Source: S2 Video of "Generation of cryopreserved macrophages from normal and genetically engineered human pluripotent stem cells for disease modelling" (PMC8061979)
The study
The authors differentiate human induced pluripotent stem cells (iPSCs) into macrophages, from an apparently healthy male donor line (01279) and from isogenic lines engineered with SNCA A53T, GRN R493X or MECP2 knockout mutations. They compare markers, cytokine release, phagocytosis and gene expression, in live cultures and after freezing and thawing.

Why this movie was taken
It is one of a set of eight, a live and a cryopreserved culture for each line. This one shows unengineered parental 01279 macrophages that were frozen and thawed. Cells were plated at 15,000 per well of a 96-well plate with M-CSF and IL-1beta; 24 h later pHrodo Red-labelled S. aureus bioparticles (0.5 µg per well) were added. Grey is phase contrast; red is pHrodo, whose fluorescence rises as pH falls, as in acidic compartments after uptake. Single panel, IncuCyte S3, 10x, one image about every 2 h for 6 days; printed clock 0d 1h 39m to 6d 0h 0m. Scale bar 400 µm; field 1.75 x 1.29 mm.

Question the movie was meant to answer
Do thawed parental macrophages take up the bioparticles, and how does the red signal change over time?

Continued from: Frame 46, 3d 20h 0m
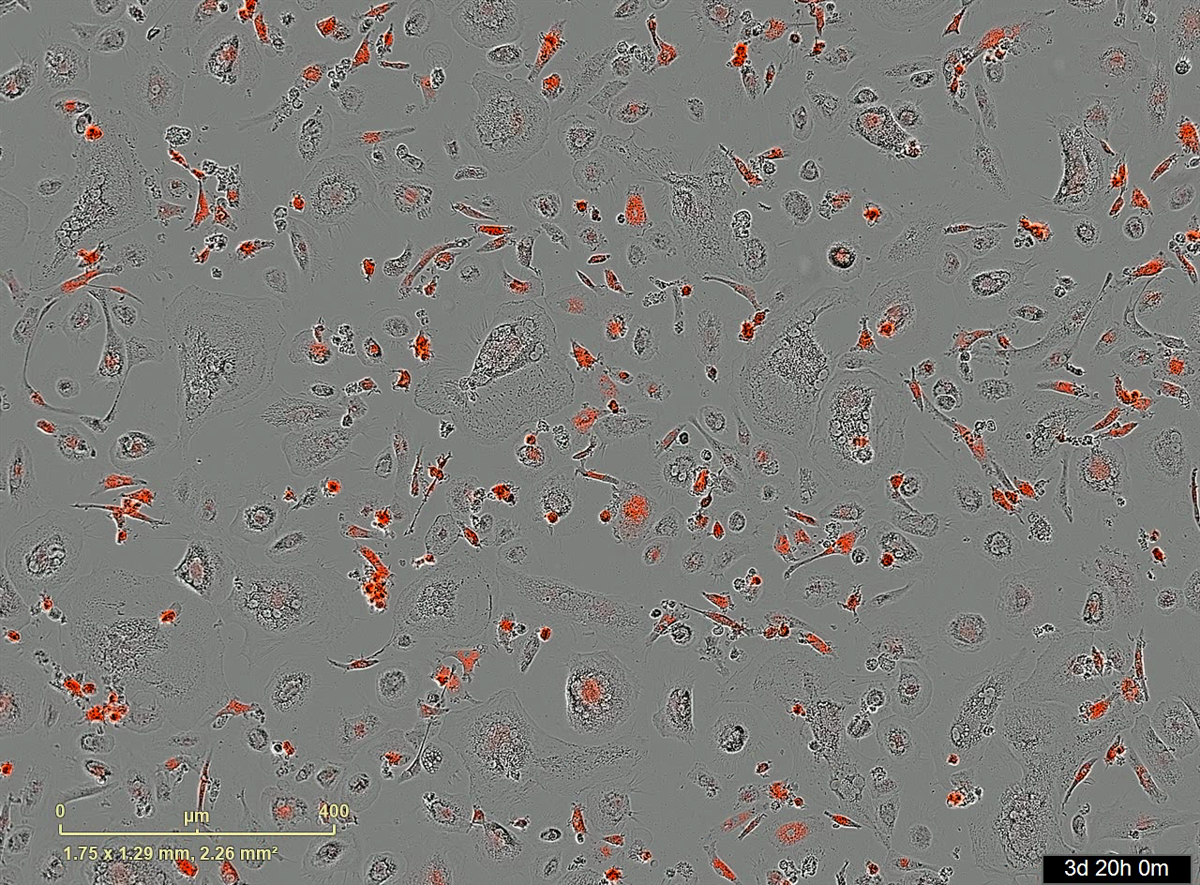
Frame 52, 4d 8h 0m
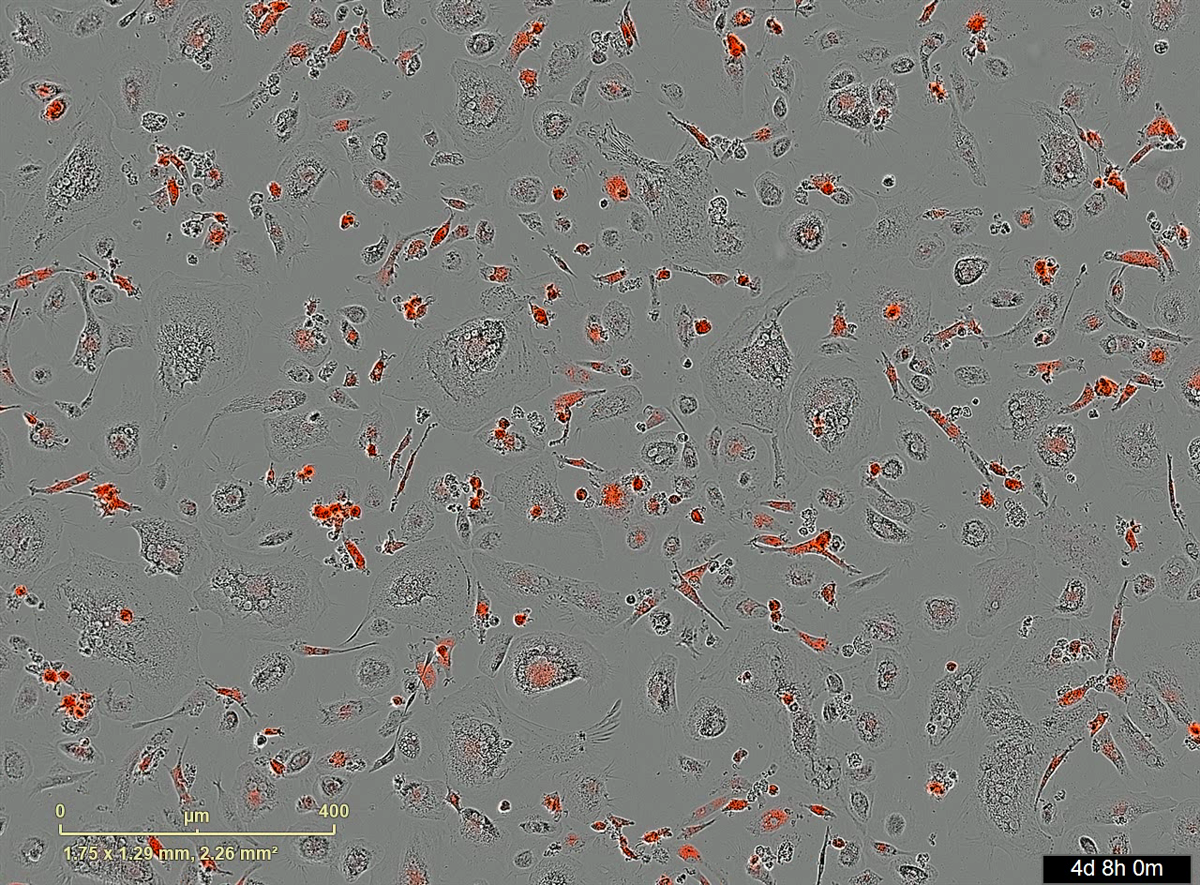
The macrophages lose acidic signal faster over these twelve hours, by about 14%, to roughly half the 18 h peak, while several giants reshape by polarising or rounding up. Right of centre, the giant beside the one with the unresolved focus draws its broad sheet into a concave-sided body with a long tail, first seen by about 4d 0h, probably through actomyosin contraction against remaining adhesions. The left-of-centre giant does the reverse: its vacuole wedge rounds up within a broad sheet, so its earlier polarity was temporary. Below centre, the labelled core stays, a little dimmer, but becomes off-centre as the cell lengthens, suggesting that cargo position can change while most of it remains acidic.

The small-cell clump compacts and sheds a loaded spindle cell by 4d 0h, then resolves into rounded, bright cells by 4d 8h. Such separation favours adhesion over wholesale fusion. At the lower left, a loaded small cell ends over the giant's granules; overlap and engulfment remain indistinguishable, as at the right-of-centre focus.

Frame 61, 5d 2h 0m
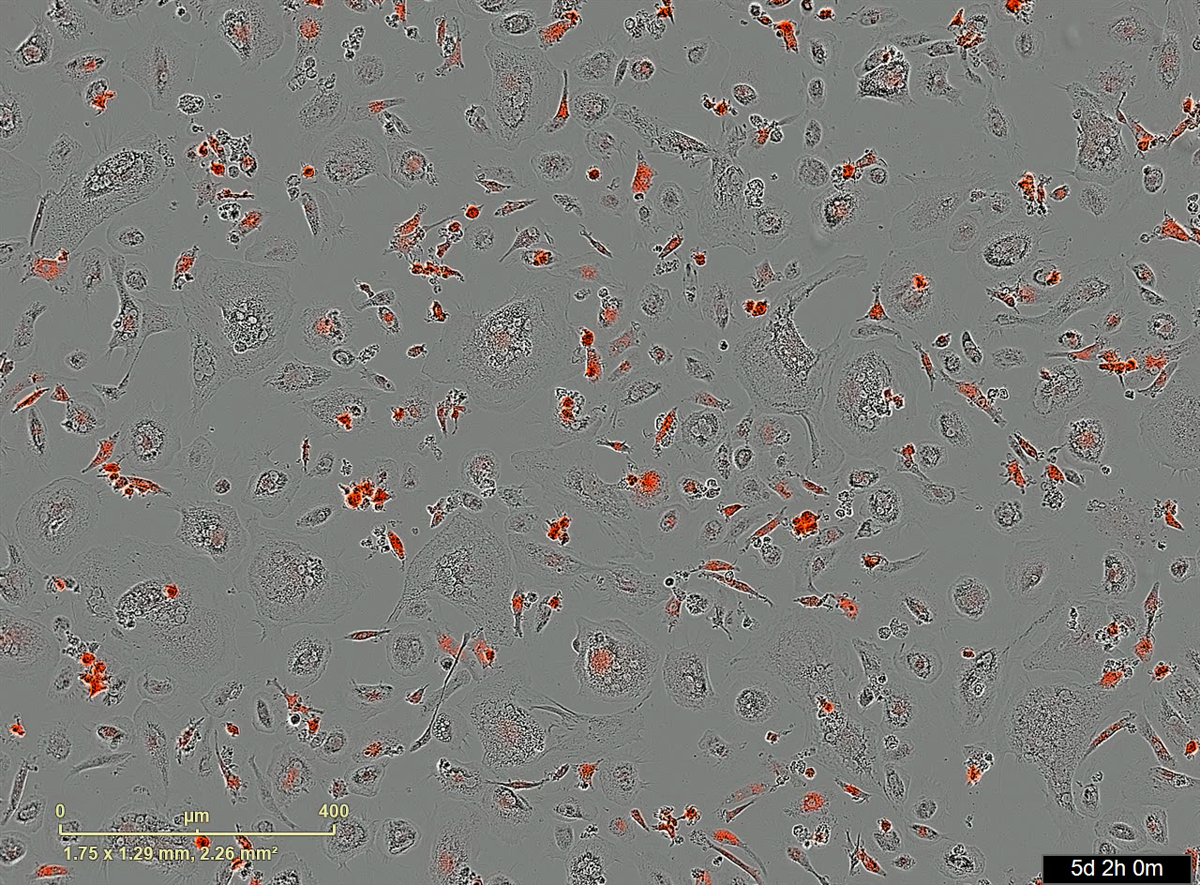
The macrophages carry less than half their peak acidic signal into day six, losing about 9% over these eighteen hours, while several giants gather their organelles and one loaded small cell clarifies what contact means. At the lower left, this cell shifts from over the giant's granules to their outer edge by 4d 14h, comes back over or beside them, then ends at the upper rim at 5d 2h, still compact and bright. Passing overlap or adhesion now fits better than engulfment; the right-of-centre focus stays unresolved.

That giant's loose granules condense into a dense crescent, and its right-hand neighbour's vacuoles round up centrally, probably through inward cytoskeletal transport. Below the labelled-core giant, whose core continues to dim slowly, another giant shows a slightly clearer pHrodo centre, suggesting modest re-acidification, regathering or new uptake against the general decline.

The tailed giant right of centre keeps its concave body and tail, so its polarity is more stable than the left-of-centre giant's was. The loaded small-cell clump stretches by 4d 18h, then compacts again without visible fusion.

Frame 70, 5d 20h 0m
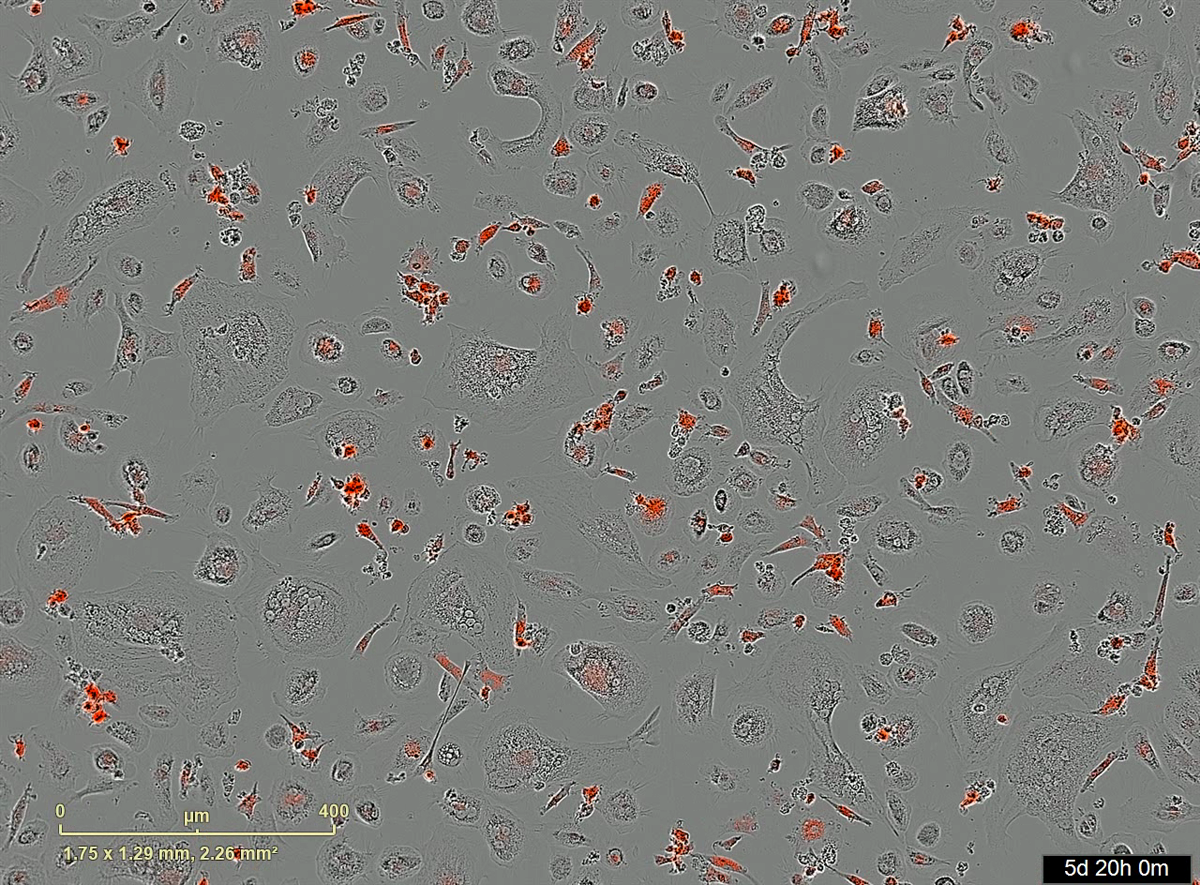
The macrophages lose acidic signal to about 40% of the 18 h peak, with a further fall of about a sixth over these eighteen hours as labelled cells become fewer, and one contact finally resolves. At the lower left, the loaded small cell moves along the giant's upper rim and by 5d 20h lies clear of its granules, still compact and bright, so that contact was adhesion or overlap, not engulfment. Right of centre, the unresolved focus now sits at the giant's outer margin among compact cells, which also favours separate cells, though less conclusively.

The giants stay plastic. The lower-left crescent disperses by about 5d 10h and regathers as a long band, while its right-hand neighbour's smooth bodies become larger and more distinct, by vacuole swelling or a change of focus. Near the top, a broad giant draws into a C-shaped body by 5d 18h, probably through actomyosin contraction between remaining adhesions. At the left, grouped loaded cells stretch into parallel spindles, bunch up, then extend again. The labelled core below centre persists as its cell becomes angular but falls to about half its brightest level, so some cargo remains acidic for days while its signal declines.

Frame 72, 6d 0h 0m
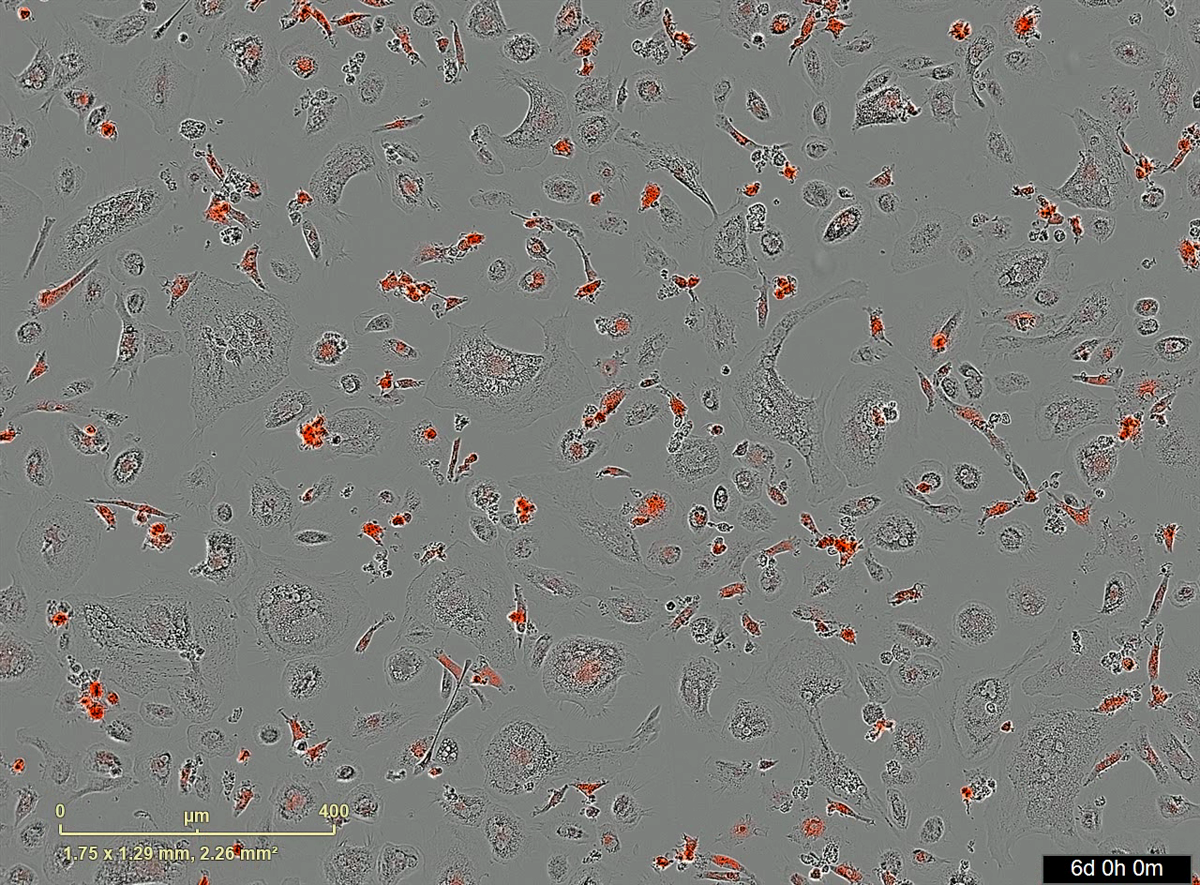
The macrophages end the record with acidic cargo still visible, but at about 40% of the 18 h peak and in roughly half as many labelled cells and clumps. Cargo-bearing cells remain motile: left of centre, a clump of loaded small cells opens into a row and ends with a process linking it to a loaded neighbour. Just below, a bright aggregate shifts to the side of a broad cell, whose overlying pHrodo focus is gone. The focus probably belonged to a small cell that joined the aggregate, so overlap fits better than uptake.

The C-shaped giant near the top fills out again during the last two hours, probably through actin-driven spreading, so its contraction was temporary. The labelled-core giant rounds up around its dimmed but persistent signal. Right of centre, compact bodies again overlap the giant's vacuoles, so my lean toward separate cells there was premature.

Overall, thawed parental macrophages gained pHrodo signal through the first day and lost it slowly afterwards, consistent with preserved uptake and acidification followed by cargo breakdown, weaker acidity, loss of loaded cells or bleaching. Without a pre-particle image or a tracked engulfment, uptake itself remains inferred.

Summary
Macrophages bind particles, enclose them in phagosomes and acidify these through V-ATPase and lysosome fusion; pHrodo reports acidity, so its brightness reflects uptake, acidification and later loss together. Thawed parental macrophages already held labelled cargo at 1h 39m. Total signal rose about 40% from 4 h to a peak near 18 h, stayed within about 13% of it through 1d 8h, then fell steadily: about a quarter below peak by 2d 6h, nearly 40% by 3d 20h and about 60% by 6d. Labelled cells and clumps fell from about 109 to 58 per mm², while those still labelled dimmed only modestly. Dark specks between cells held near 1,000 per mm² for 22 h, halved by about 1d 14h, and were below 150 by 2d 20h and about 95 at 6d. If they were bioparticles, clearance probably continued while older cargo lost signal.

Small loaded cells kept moving, clumping and separating. Giant cells repeatedly gathered and dispersed their organelle-rich zones, probably through cytoskeletal transport. Several lost pHrodo within 10 h; one below centre kept a labelled core that doubled from 4 h to 2d 20h, then halved by 6d.

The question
Yes, with one limit. The rise after 4 h supports uptake and acidification by thawed parental cells, then a slow decline over five days. In mouse macrophages, S. aureus bioparticle signal plateaued at about 5 h and held to 24 h, and uneaten particles gave no signal (PMC5012892), so the later peak here is slow but plausible. Uptake itself is inferred: there is no image before particle addition, no particle-free control, and no particle followed into a cell. A diffuse background glow, gone by 8 h, makes the earliest level uncertain.

The live parental culture (S1) differs: its signal rises about sixfold from 1h 39m to 18 h and is still about 80% of its maximum at 6d. The three engineered cryopreserved cultures also rise over the first day or so and then fall by roughly 40 to 50%. Imaging alone is therefore unlikely to explain the whole decline, if exposures matched. The live field is much more crowded, so this single pair cannot show that freezing changed uptake per cell. The fall could reflect cargo degradation, weaker acidity, loss of loaded cells, or some bleaching.

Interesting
First, cells differ greatly in how long they keep signal. Several giants fade within hours, yet one keeps a labelled core, and a three-pointed loaded cell beside the right-of-centre giants stays bright from the first day to the end. Lysosomal pH or degradation may differ. Round bodies about 15 µm across surround the persistent core, and could be vacuoles or nuclei. In human Langhans-type giant cells nuclei ring the border, and multinucleation raises expression of V-ATPase subunits (PMC9986822). The difference is clear, but its cause is uncertain. Pairing pHrodo with a pH-insensitive label, plus a nuclear stain, would separate acidity from cargo loss and test for fusion.

Second, signal rises while speck density is steady, and specks disappear only after the peak. Early brightening may come from particles already bound or inside, and late uptake may be offset by degradation; detachment or debris clearance could also explain the loss. I am fairly sure of the order, unsure of its cause. Dual-labelled particles, cytochalasin D and cell-free wells would test this.

Third, the left-of-centre giant's signal fades and returns (20h, 3d 6h to 3d 20h) as its organelles reorganise. This could reflect reversible acidity, regathering or masking by vacuoles; confidence is moderate. Confocal ratiometric pH imaging with lysosome labelling, with and without nocodazole or bafilomycin, could distinguish these.

